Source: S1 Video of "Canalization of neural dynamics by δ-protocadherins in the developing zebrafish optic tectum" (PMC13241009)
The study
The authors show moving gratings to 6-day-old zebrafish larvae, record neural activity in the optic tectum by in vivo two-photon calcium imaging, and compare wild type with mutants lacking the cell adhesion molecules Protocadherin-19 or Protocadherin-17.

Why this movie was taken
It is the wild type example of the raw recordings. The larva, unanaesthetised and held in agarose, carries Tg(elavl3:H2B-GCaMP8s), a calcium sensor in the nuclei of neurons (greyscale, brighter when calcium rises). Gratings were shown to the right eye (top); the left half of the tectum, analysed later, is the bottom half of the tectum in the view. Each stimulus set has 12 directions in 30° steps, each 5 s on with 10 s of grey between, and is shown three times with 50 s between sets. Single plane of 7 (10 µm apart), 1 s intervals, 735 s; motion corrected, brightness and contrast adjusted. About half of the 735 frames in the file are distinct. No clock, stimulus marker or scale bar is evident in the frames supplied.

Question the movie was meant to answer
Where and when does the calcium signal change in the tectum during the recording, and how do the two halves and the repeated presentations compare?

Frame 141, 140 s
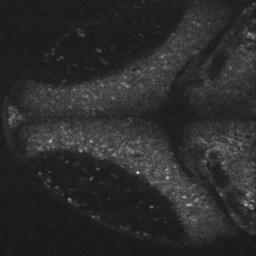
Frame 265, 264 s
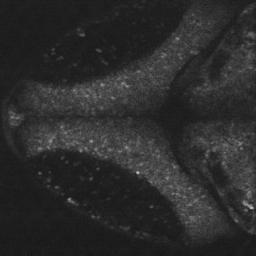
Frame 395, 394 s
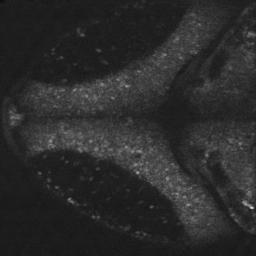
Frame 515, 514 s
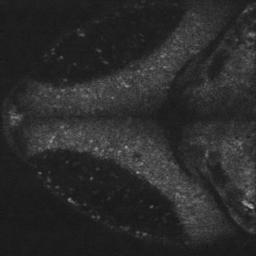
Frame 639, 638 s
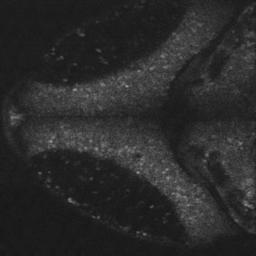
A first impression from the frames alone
Bilateral hindbrain events recur at a nearly constant interval of about one minute, across gratings and pauses. The notes list two-sided hindbrain rises near 30, 85, 146, 200, 257, 315 and 375 s, which makes intervals of 55, 61, 54, 57, 58 and 60 s. The rhythm then loosens: 456, 512, 570 and 618 s, with a weak one near 692 to 702 s. Events fall at different phases of the 15 s grating cycle and also in pauses. Such regularity suggests a slow internal clock, such as an arousal or motor-attempt cycle, more than random struggles. The known larval hindbrain oscillator linked to turning alternates between left and right with a period of tens of seconds, so a two-sided one-minute rhythm would be something different. The kymograph shows a brief stripe near 455 s, so at least that event may include movement.

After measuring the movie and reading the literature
Hindbrain flares each minute, some with tissue movement
In one restrained fish larva watching moving stripes, cells on both sides of the hindbrain lit up together twelve times, about once a minute and with no detectable link to the stripes, and at three of these moments the tissue visibly shifted, which suggests attempts to move.

The wild type larva shows something the study did not analyse. Behind the tectum, cells in both halves of the dorsal hindbrain, probably cerebellum by position, brighten together and fade over about ten seconds. All twelve rises listed by the first reader are there, eleven strong and one weak at 694 s. Much the same pattern of cells returns (median map correlation 0.61 between events, -0.16 with control epochs), and the two sides follow each other (r=0.92). The background does not join in. Three of twelve events lie outside the grating sets, and I found no preferred grating phase (P=0.50, n=9).

The spacing is regular: eleven intervals average 60 s with a CV of 0.16, the first six 57.5 s with a CV of 0.05. Chance placement does not give this. A process that waits 45 s after each event and is otherwise random does, overall (P=0.17); the early run remains somewhat unusual (P=0.024), but was picked afterwards. One trap: the sets repeat every 230 s, four times 57.5, so a free rhythm imitates stimulus locking. Coincidences between sets are at chance (P=0.29).

What the events are was not recorded: no tail, eye or paralysis data exist. The tissue gives indirect evidence. In the tectum, displacement is conspicuous in three frames, at 198, 454 and 692 s, and all three immediately precede an event (P=0.003). Thus three of twelve events have a displaced frame. The other nine show a small excess before the peak (1.97 against 1.04 noise units, P=0.003) that is gone after it, though tectal activity could contribute. Brightening outlasts the displaced frame and is cell-specific, so it is not itself an artefact. I infer motor attempts, most too brief to be caught in one plane. Whether an internal clock paces them is untested; attempt and clock are not alternatives.

The other movies, all mutants, have similar two-sided events (three of three) but no clear minute (CV 0.34, 0.62, and one fish with four events). The movement link holds alone in S2 but not in S3 or S4, where one of two displaced frames precedes a detected event; in S3 three of twelve events start near a set onset. The regular minute therefore belongs to one fish; a genotype effect cannot be judged.

The paper masks its analysis to the left tectum and averages trials; Figs 1, 2, S1 and S4 plot tectal cells only. Motor-related cerebellar signals in larvae are known, and the known oscillator alternates sides at 20 s. I found no two-sided one-minute rhythm in ten searches, a limited test. Tail recording in several wild type larvae, with and without paralysis, would decide.

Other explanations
1. Clock-like arousal or motor oscillator near 57 s, rather than attempts with a dead time. For: CV 0.05 over seven events, continuing through pauses. Against: later intervals of 81, 48, 75 s; a 45 s dead time suffices overall (P=0.17); 0 of 3 other fish clearly regular. About 17%, and it can coexist with movement.
2. Movement artefact in brightness. For: 3 of 12 events have a displaced frame. Against: events decay over about 10 s, repeat the same cell pattern, and displacement is back to baseline after the peak. About 3%.
3. Grating response. For: matching times in sets 1 and 2. Against: 3 of 12 events outside sets, no grating phase, coincidences at chance (P=0.29). About 5%. In S3, 3 of 12 events do start within 10 s of a set onset, so some events in that fish may be evoked.
4. Known turning oscillator (HBO/ARTR). Against: antiphasic, period about 20 s; here r=0.92 between sides. About 3%.
5. Scanner, laser or display cycle. Against: background does not follow and other movies have different times. About 2%.

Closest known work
Nearest: PMC4841782 (passages opened): spontaneous fictive turning with whole-brain H2B-GCaMP6f imaging, including untuned or weakly tuned motor-related signals in the cerebellum. Same: motor-linked cerebellar activity without a driving stimulus. New here at most: two-sided events spaced near 57 s in one fish.
PMC5608914 (passages opened): self-oscillating hindbrain population pacing gaze; left-right alternation, period 19.9 +/- 4.8 s. Differs: two-sided, about three times slower here.
PMC6134141 (passages opened): hindbrain imaging with tail recording; motor-correlated cells, evoked swims.
PMC12393609 (passages opened): head-restrained H2B-GCaMP6s larvae, struggles classified and motor-associated hindbrain groups; no regular interval in the passages read.
PMC13104814 (passages opened): struggle-then-pause control by hindbrain noradrenergic neurons and astroglia, about 18 s suppression in hypoxia; a possible source of a dead time, not this rhythm.
PMC4508848 (passages opened): probability of a spontaneous tail movement in a random 3 s window is close to zero in agarose; no interval analysis in the passages read.

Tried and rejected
A strict rise-rate detector and a median-deviation template threshold missed visible events. Frame correlation as a motion test was dominated by grating responses and gave no link (0 events with a bad frame); band correlation mixed in the active hindbrain; local displacement in tectal patches replaced both. Rigid tectal shift was mostly drift, at most about 0.2 px near events. Component analysis recovered the events as the top component in main and S2 but split them in S3 and S4. Pooled intervals gave 18 of 33 in 50-66 s, but 8 come from the main movie and the window was chosen afterwards.

